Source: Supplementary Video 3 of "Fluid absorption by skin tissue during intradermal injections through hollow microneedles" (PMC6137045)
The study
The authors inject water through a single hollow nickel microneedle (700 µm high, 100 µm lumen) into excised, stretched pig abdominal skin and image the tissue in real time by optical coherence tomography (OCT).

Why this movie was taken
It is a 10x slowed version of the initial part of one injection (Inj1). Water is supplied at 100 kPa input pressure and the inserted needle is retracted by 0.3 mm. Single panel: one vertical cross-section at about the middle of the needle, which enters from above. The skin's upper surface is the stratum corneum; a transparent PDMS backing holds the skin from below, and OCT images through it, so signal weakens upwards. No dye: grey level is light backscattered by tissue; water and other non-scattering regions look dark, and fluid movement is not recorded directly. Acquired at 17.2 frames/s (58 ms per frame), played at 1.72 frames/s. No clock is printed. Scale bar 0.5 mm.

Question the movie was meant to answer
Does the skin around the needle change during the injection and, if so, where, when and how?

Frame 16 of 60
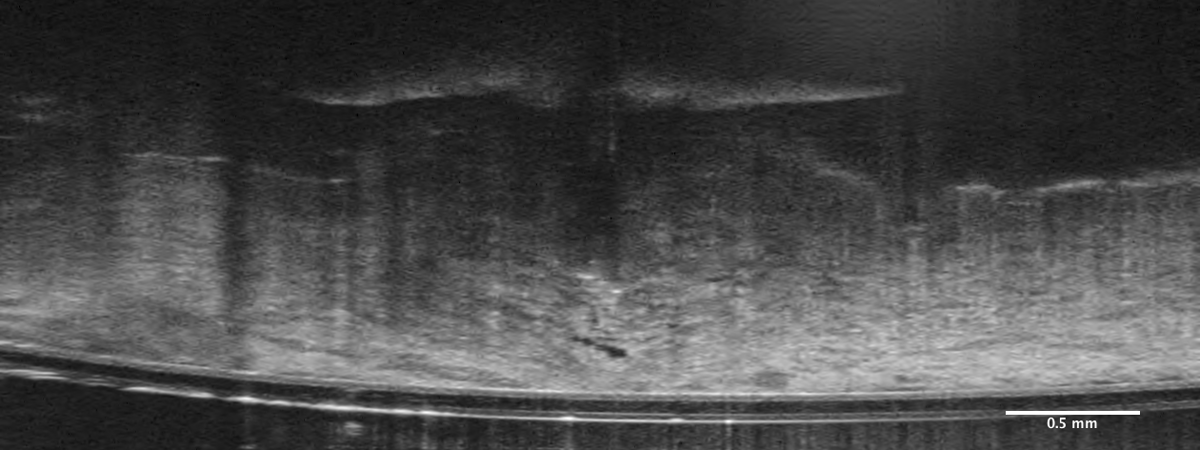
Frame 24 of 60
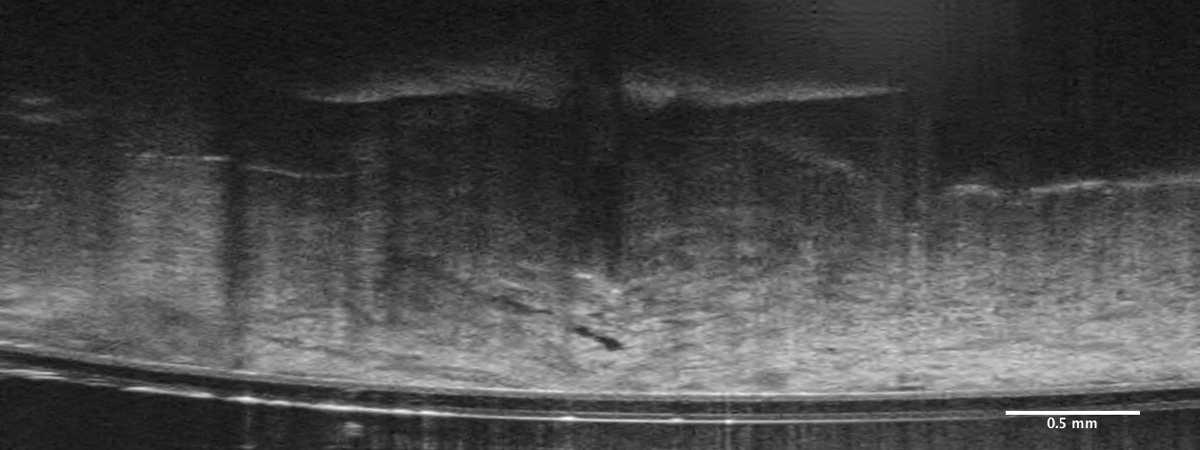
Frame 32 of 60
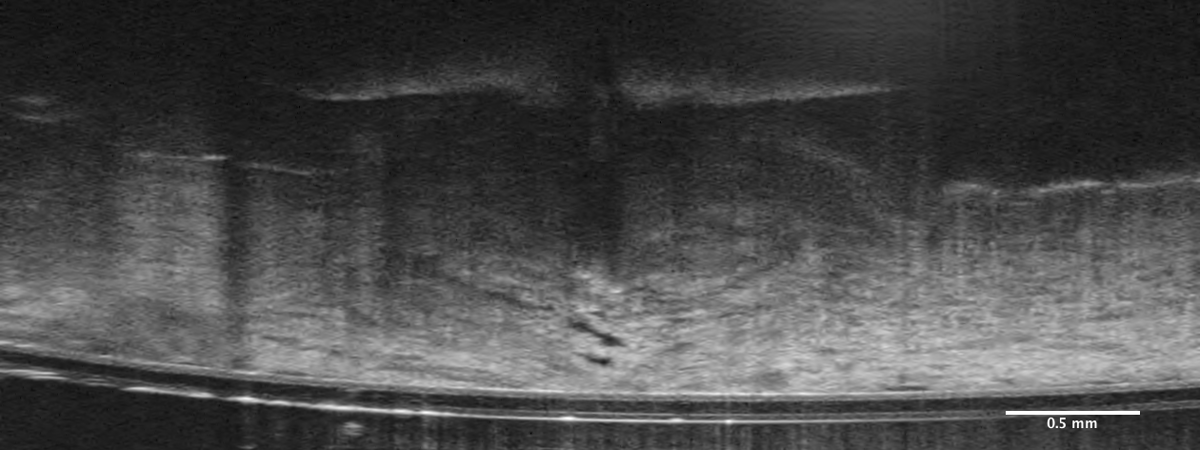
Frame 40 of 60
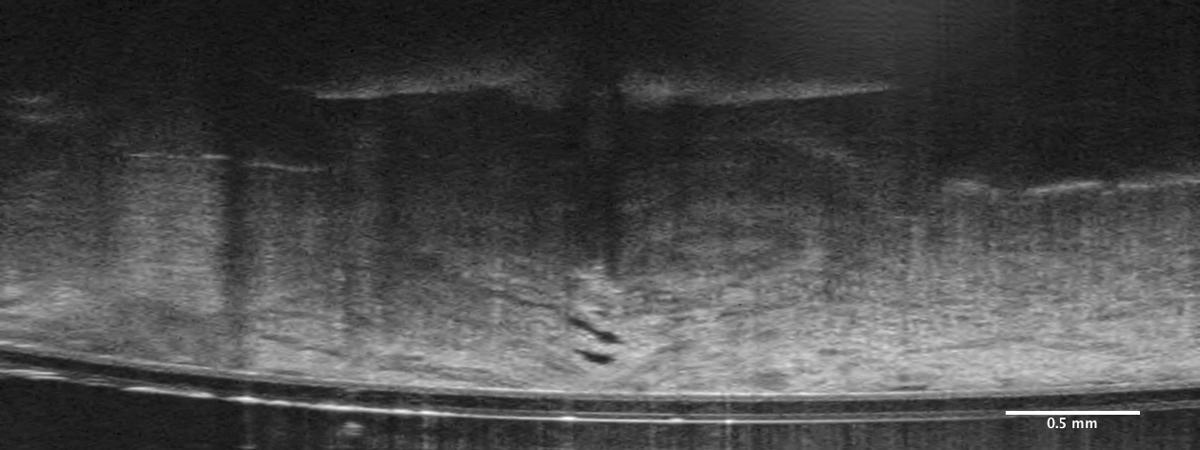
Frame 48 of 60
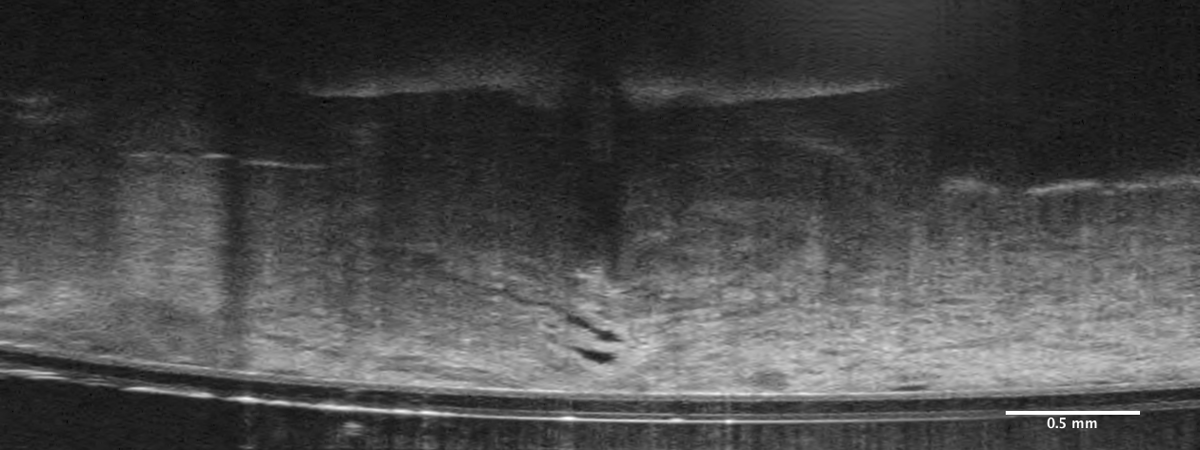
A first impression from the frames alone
The main splits lie in the vacated needle footprint and are about as wide as the shaft, so they may be reopened puncture rather than newly split dermis. In frames 1-5 the tip sits about 0.1 mm above the PDMS. The oblique cleft (from about frame 16) and the deeper slit (from about frames 27-32) later lie at or just above that former tip depth. Both stay mostly within the lateral width of the shaft, and their blunt ends line up beneath one shaft wall. The deeper slit appears almost where the tip had been. The notes read these as planes moving into intact dermis. The geometry also fits elastic closure of the track at retraction, then water prying apart its weak, cut or crushed walls in steps. Only the thin lateral path clearly leaves the footprint. That would make the puncture wound, not native fibre layering, set where the first fluid spaces form. Elastic recoil moves tissue upward, so matching image positions do not prove matching material.

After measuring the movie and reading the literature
Injection clefts open where the needle tip pressed
In one of two filmed injections of water into pig skin, the lasting dark clefts opened directly beneath the partly withdrawn needle, near the depth its tip had reached; the first brief dark gaps were mostly off to the sides, the second injection matched only loosely, and the cause was not tested.

The tests that would decide the cause could not be run: there is no volume scan, histology or injection without prior insertion, and speckle is lost while the needle moves. What follows is position, seen in one of two injections.

A hollow needle stands in pig dermis, its tip about 0.1 mm above the backing. When it is withdrawn by 0.29 mm (76 px), dark spaces, presumably water, open below it. The first reader noticed that the main ones sit in the space the needle had left. In the image this holds for both lasting clefts of Inj1: from frame 14 to 60, 85-100% of the strict dark area lies within the shaft width, against 17% if spread evenly (65-99% at a looser threshold). The deep slit starts on the former tip line at frames 27-30, then rises. Nothing is detected before retraction. But the very first dark spaces, frames 7-9, lie mostly outside the footprint, one about 0.3 mm to the right, so the wound does not set where fluid spaces first appear.

Same place is not same material. Followed backwards, both clefts converge by frame 10 on a layer about 0.04 mm thick around the old tip plane. That fits tissue pressed under the tip. It is not proof: the oblique cleft and its roof lie a few pixels above the tip line at that frame, the deep slit's own track fails the forward-backward check and is bracketed by its roof, and nothing can be followed from frame 5 to 9. A reopened shaft track would be expected to look like a vertical seam, and these clefts are nearly horizontal; yet a cut or ring crack at the tip cannot be excluded.

A simpler rival remains. Correlation maps show a V-shaped expansion front whose apex lies under the tip, as the authors show for five injections. Symmetry puts it there with or without damage, so position cannot decide.

Inj2 speaks partly against. Its cleft opens below the tip, but overhangs the shaft wall, stays above the former tip depth when tracked back, while tissue beneath moves down; a branch leaves sideways, and it is below threshold by frame 60.

The source figures show the clefts; I found no discussion of their position in what I read (Figs 2 and 6, and most supplement pages, unopened). That needle damage seeds fluid splitting is already used in aorta and considered in brain infusion. What remains is a modest position measurement in one injection, with cause unresolved.

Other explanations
(1) Splitting at the expansion-front apex with no role for needle damage, about 0.3. For: cleft slopes resemble left-hand dermal streaks running beyond the footprint; the V apex lies under the tip; Inj2 clefts cross the shaft wall. By symmetry the apex must lie under the tip, so position cannot separate this from damage. Against: the abrupt right ends near the shaft wall; the oblique cleft first appears at y353-359, above the deepest low-correlation bands (about 365-373), so birth exactly at the front was not shown.
(2) Reopened vacated puncture, walls pried apart (first reader), about 0.25. For: footprint and former-tip depth; in Inj2 a dark curved gap lies right under the tip just after retraction (frames 16-17); the oblique cleft's roof tracks to slightly above the tip line. Against: a closed shaft track would be expected to reopen as a near-vertical seam, whereas these clefts slope only 0.14-0.48; the deep slit tracks to about 370, below the tip line; first dark spaces are lateral. A ring crack at a cored plug, named by the paper, would be a form of this and is not resolved.
(3) Optical artefact (shadow, refraction, noise), about 0.05: imaging is from below, clefts are deeper than the needle, move smoothly and are absent in frames 1-5. That dark means water is inferred.

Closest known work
Nearest: PMC13308357 (preprint, passages opened): fluid injection into pig aortic wall; the 25G needle is retracted about 0.5 mm 'to enlarge the initial damaged volume', and delamination is treated as hydraulic fracture, a smaller needle likely leaving a smaller damaged region. Same idea: needle damage seeds fluid splitting. Differs: tissue, and no mapping of clefts onto the former tip.
PMC6137045 (source, opened): same images; reports expansion without one large cavity, the V front and a possible ring crack; cleft positions not discussed in what I read.
PMC4002424 (passages opened): rat brain; insertion damage and fluid-filled gaps along the needle steer infusate. Concerns backflow along the shaft.
PMC12350599 (passages opened): hollow microneedle model treating the removed needle's hole as a cavity.
Left as new: only the position measurement in skin, in one injection. The searches that ran found no such map.

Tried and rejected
Direct matching of sub-tip tissue from frame 5 to later frames failed under the needle (0.15-0.47), although it worked at x450 (0.83-0.90) and x750 (0.80-0.88). Forward tracks from frame 5 below the tip diverged (one patch to y318, neighbours at about 372-390) and were discarded. The smallest tracking window on the deep slit drifted sideways (error about 24 px) and was not used. Parallelism with the tip slope (about 0.5) was not used as proof: deep-slit slope is 0.14-0.22 and left dermal streaks have slopes like the oblique cleft's. Inj2 frames 13-18 are too blurred for tracking through retraction; tracking from frame 24 back to 18 gave a stationary cleft, against the preferred reading.

